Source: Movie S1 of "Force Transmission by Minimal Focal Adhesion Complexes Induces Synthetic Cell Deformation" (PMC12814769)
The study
The authors rebuild simplified focal adhesion-like protein complexes from purified proteins on artificial lipid membranes, flat or vesicle-shaped, and test how they interact with actin and myosin. There are no cells.

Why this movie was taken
It belongs to the flat-membrane part. A supported lipid bilayer containing PIP2 and integrin β1 tails was incubated with kindlin-2 and talin-1, then paxillin, FAK, zyxin and VASP. A mixture with 2 µM G-actin (12.5% labelled), capping protein, profilin and ATP was then added; no myosin is listed for this step. Four panels, left to right: greyscale (unlabelled in the frames; probably β1 tails, epifluorescence), magenta (paxillin, marking the protein complexes, epifluorescence), yellow (actin, total internal reflection fluorescence), and a merge. The printed clock runs from 00:00 to 08:40, read as min:s, so about 20 s per frame over 27 frames. Scale bar 2 µm.

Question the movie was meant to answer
How does the actin signal on the membrane change over time, and how is it arranged relative to the paxillin-marked complexes?

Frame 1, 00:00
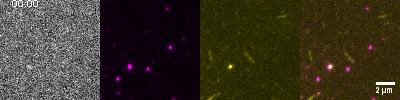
Purified adhesion proteins have assembled on a fluid bilayer, and the experiment tests whether they can gather and build actin. In cells, PIP2 and integrin β tails recruit talin and kindlin, which engage paxillin and FAK. Zyxin brings in VASP, a tetramer that binds filaments, can nucleate them when zyxin concentrates it (PMC11118565), and speeds barbed-end growth using profilin-actin. Talin also binds filaments, but without vinculin, which is not listed here, it did not recruit them to artificial membranes in one earlier study (PMC7384861). Profilin suppresses spontaneous nucleation and capping protein stops free barbed ends, so this mixture should favour growth where VASP is concentrated. With no myosin listed, any change should come from assembly, binding or diffusion rather than motor contraction.

At clock zero the complexes already exist as a few separate paxillin puncta of differing brightness, but most carry no detectable actin. The brightest is the exception: a compact actin spot coincides with it, perhaps a small actin cluster or captured monomer, since no filament is resolved there. It also carries a faint spot in the probable β1 channel, about four times the local noise, as expected if integrin tails are concentrated there; at the other puncta β1 cannot be separated from noise in one frame. Elsewhere, a few filaments roughly 1 µm long lie close enough to the membrane for TIRF, mostly away from puncta, so polymerization began before this frame. They may have nucleated in solution and landed, or grown from complexes too dim to see.

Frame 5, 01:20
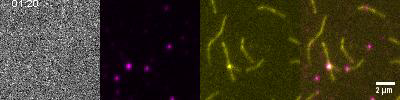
Actin is now polymerizing across the membrane, and some of that growth is tied to the complexes. The brightest paxillin punctum sprouts a short filament by 00:20, which reaches about 2.5 µm by 01:20, when a second segment also extends from the opposite side. Its compact actin spot persists, so it is more likely a growth-competent cluster or anchored filament than the captured monomer suggested earlier. A new filament also appears at a neighbouring punctum at 00:40 and lengthens with one end staying there.

The longer arm gains roughly 0.03 µm/s, about 10 subunits/s, plausible for barbed-end growth from this actin pool. VASP may be nucleating filaments or holding and protecting their ends, but uniform labelling hides where subunits add, and captured filaments could look similar.

Complexes are not required for growth, nor does attachment to one visibly speed it: a filament away from bright puncta extends from about 1 µm to about 5 µm, with one end advancing at roughly 0.05 µm/s, while other puncta remain bare. Another filament extends across a punctum, so some overlap reflects encounter. The paxillin puncta barely change, suggesting actin is growing around pre-existing complexes without yet rearranging them.

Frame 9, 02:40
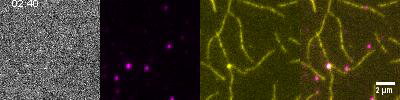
The sparse filaments are now elongating into a connected network, with the brightest complex as one of its hubs. Its first arm meets an older filament at 01:40, making a Y-shaped contact. No Arp2/3 is listed, so this is an encounter rather than branching. Its opposite arm gains about 2 µm over the interval, and a third thin strand now links it to the neighbouring punctum. The compact actin spot persists, consistent with VASP, perhaps helped by talin, holding several filaments there.

A third complex, cut by the lower field edge, now has a filament beside it: a strand emerges there by 02:20 and its free end has advanced about 1.6 µm into the field by 02:40. It may have been nucleated or held at the complex, or may only pass it, since its base lies at the edge of view.

Growth is largely one-ended: a filament near the hub's neighbour keeps one end almost fixed while the other advances about 0.04 µm/s, as expected for barbed-end growth, until it meets the long filament at 02:40. That long filament pauses at 01:40 and has passed beyond the field by 02:00, a step little larger than its earlier ones, so uneven elongation suffices to explain it.

Another filament reaches a previously bare punctum by 02:20 and extends past it, so complexes also acquire actin by encounter. The paxillin puncta stay put, with no sign of contraction.

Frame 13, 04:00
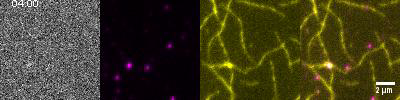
The brightest complex has shifted from anchoring thin filaments to building a dense bundle. Its compact actin spot widens at 03:00, becomes a tapered wedge just over 1 µm long by 03:20, and by 03:40 is a bar about 2 µm long, brightest at the complex, that joins a filament already lying near the field edge. That taper suggests several filaments of unequal length starting there, probably nucleated or held together by clustered VASP, which can bundle actin. The wedge advances about 0.03 to 0.04 µm/s, no faster than filaments elsewhere, so what changes here is the number of filaments rather than the speed of each; joining or sliding of captured filaments could contribute.

Paxillin at this punctum hardly changes, so actin is increasing without matching growth of the complex. Another bright punctum remains bare although a strand passes close to it, so paxillin content alone does not predict activity.

Elsewhere, the network keeps connecting. The filament emerging beside the lower-edge complex lengthens away from it to about 4 µm by 04:00. The filament that crossed a neighbouring punctum meets the hub's lower arm at 03:20, and the combined strand brightens beyond the junction, suggesting alignment. The long strand past the other neighbour contacts a separate filament by 03:40.

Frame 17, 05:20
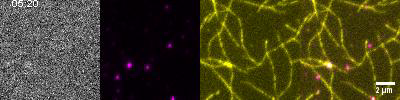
The actin is becoming a shared network, as more growing filaments run into one another and into complexes that began with little or no actin. A free filament curves toward the complex at the lower field edge, advancing roughly 0.04 µm/s. By 05:20 it converges there with a third filament that had swung sideways while lengthening, as a loosely held filament would, and with the one that has emerged beside this complex since 02:20. The first two are encounters; the last grew outward, so nucleation or early holding there is also possible. Actin at this complex begins to brighten from 04:40, and its paxillin rises modestly too, so it may be gaining material while it gathers filaments.

The outward-growing filament meets the long strand by 04:20, and what appears to be its continuation passes about 0.3 µm to the side of the bright, bare complex by 05:20 without leaving an actin spot. Being close to a growing filament is therefore not enough for a complex to collect actin.

Growth away from bright complexes continues: a side strand appears along an older filament at 04:20 and meets the next filament by 05:20, probably a filament peeling off or growing alongside it.

At the hub, the dense bar opens into strands that diverge from the complex, so my earlier "dense bundle" is better called a loose fan, anchored together mainly at its base. Paxillin puncta stay in place, with no sign of contraction.

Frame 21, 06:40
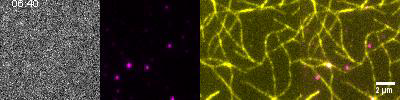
New actin now builds up at three other complexes rather than at the original hub, and two of them are only weakly marked by paxillin. The lower-edge complex, where filaments had converged, develops a compact bright actin spot, a second focus beside the hub. A short strand that has ended at a faint punctum near the lower edge since the start thickens into a bright rod by 06:00. Another thickened strand runs from a dim upper punctum and advances away about 0.03 µm/s, until it meets the bent filament that closes the network above the hub at 06:40. Such brightening means several filaments overlap along most of their length, probably cross-linked by VASP, though alignment without VASP could look similar. Even complexes with little paxillin may therefore organise actin.

The filament passing the bright, bare complex keeps growing and bends around it into an arch, still leaving it without an actin spot. By contrast, the filaments at the lower-edge complex stay converged there as its actin spot brightens, suggesting they are held.

Between complexes, two filaments merge by 05:40 and stay joined, while a short strand appears beside them. Paxillin puncta still hold position, so network rearrangement needs no motor.

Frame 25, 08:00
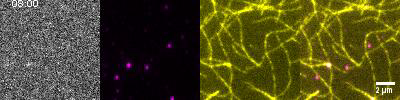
Actin now concentrates at two complexes while the network between them holds its layout. At the dim upper punctum, several strands overlap in a dense band that becomes brightest around the complex by 08:00, although its paxillin stays weak. At the lower-edge complex, one converging strand thickens into a wedge that tapers away from the puncta, echoing the hub at 03:20. That strand arrived by encounter at 04:40, so a captured filament can evidently seed a bundle there, probably with VASP cross-linking further filaments along it.

Growth continues nearby: the diagonal filament on the far side of the arch keeps one end fixed while its free end bends aside by 07:20 and advances roughly 0.03 µm/s. A separate short strand ties it to the upper network from the same time. Meanwhile the hub's actin no longer increases, as has been true since about 04:40, and the bright complex beneath the arch still lacks an actin spot.

The probable β1 channel still shows the faint spot that the hub has carried from the start, consistent with integrin tails remaining there while actin has built up around them.

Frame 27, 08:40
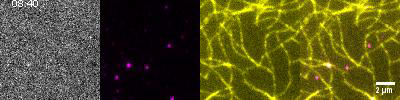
The dim upper complex is now the strongest organiser of actin, and its band is opening into a splayed array. A strand emerging from beside its punctum reaches about 1 µm out by 08:20, then mainly brightens into a curved, thick spur by 08:40, as if neighbouring filaments zip together. VASP cross-linking would explain this, though side-by-side growth or a folded filament could too. Its paxillin stays weak, so actin output is again uncoupled from paxillin content.

Polymerization has not run down: the filament that ended at a V-shaped contact pushes past it at roughly 0.04 µm/s and meets the long filament beside it by 08:40, about the pace seen early on. Free monomer and uncapped ends must therefore remain.

The hub and lower-edge complex keep their actin, while the bright complex under the arch still lacks a spot. Over the movie, stationary complexes became selective anchors within a membrane-wide network that also grew without them, with no evident contraction.

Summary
Adhesion proteins preassembled on the bilayer act as selective actin anchors within a network that also grows without them. At 00:00, paxillin puncta were present, one already held compact actin and a faint probable β1 signal, and a few short filaments lay mostly elsewhere. By 01:20, filaments extended from the brightest complex and a neighbour, the hub's longer arm at about 0.03 µm/s, while an unattached filament advanced at about 0.05 µm/s. By 02:40, encounters had linked filaments into a sparse network, and another filament had begun growing from beside the lower-edge complex. From 03:00 to 04:00, the brightest complex built a dense wedge and then a bar, which opened into a loose fan by 05:20. Filaments converged at the lower-edge complex by 05:20, and actin thickened there and at two weakly marked complexes up to 08:40. VASP probably nucleates or cross-links these filaments, as zyxin-gathered VASP does elsewhere (PMC11118565). Talin's part is less certain, because without vinculin it did not recruit filaments to membranes in another system (PMC7384861); neither was imaged here. The puncta stayed in place, and nothing resembled contraction, as expected without myosin.

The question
Actin signal rises throughout, about sixfold above background, from isolated filaments (00:00) to a connected network (02:40, 05:20) and then a denser one with thick bundles (06:40, 08:40). The diffuse background also doubles, so some of the added actin is not in resolved filaments. Its relation to paxillin is selective. Compact actin coincides with the brightest complex from the start, and filaments radiate from it by 01:20 to 02:40. The other complexes together carry more actin than random positions clearly only from about 05:20, when the lower-edge, dim upper and faint lower complexes brighten. Much actin nevertheless lies between puncta, and one bright complex never gains an actin spot. The movie answers clearly for change over time and arrangement in this field. It answers only partly whether complexes nucleate actin or capture it: both outward growth and arrival by encounter occur, there is no control without complexes, and uniform labelling hides growing ends.

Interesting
1. Actin accumulation does not follow paxillin content: a dim complex organises the strongest late array, while a bright one stays bare even as a filament grows past within about 0.3 µm. Complexes may differ in VASP or talin content. I am confident of the mismatch in these few puncta, less so of the cause. Two-colour imaging of VASP or talin with paxillin, and omitting each protein, would test this.

2. The hub carries thin filaments for over two minutes, then its local actin nearly doubles between about 02:20 and 04:40 and levels off, while its paxillin stays flat. Bundling may need a threshold number of filaments, although gradual VASP recruitment or arrival of a preformed bundle could look similar, and the brightest part is near saturation. My confidence is moderate to low, from one clear example. Varying actin and VASP amounts, with single-filament tracking, would help.

3. Filaments attached to complexes grow no faster than unattached ones, and some still elongate at about 0.04 µm/s after eight minutes despite capping protein. Complexes may therefore raise filament number rather than speed; VASP may protect ends, or capping protein may simply be too dilute. I am fairly sure of the growth, unsure of protection. Titrating capping protein with and without VASP, while imaging labelled versions of both at filament ends, would separate these.

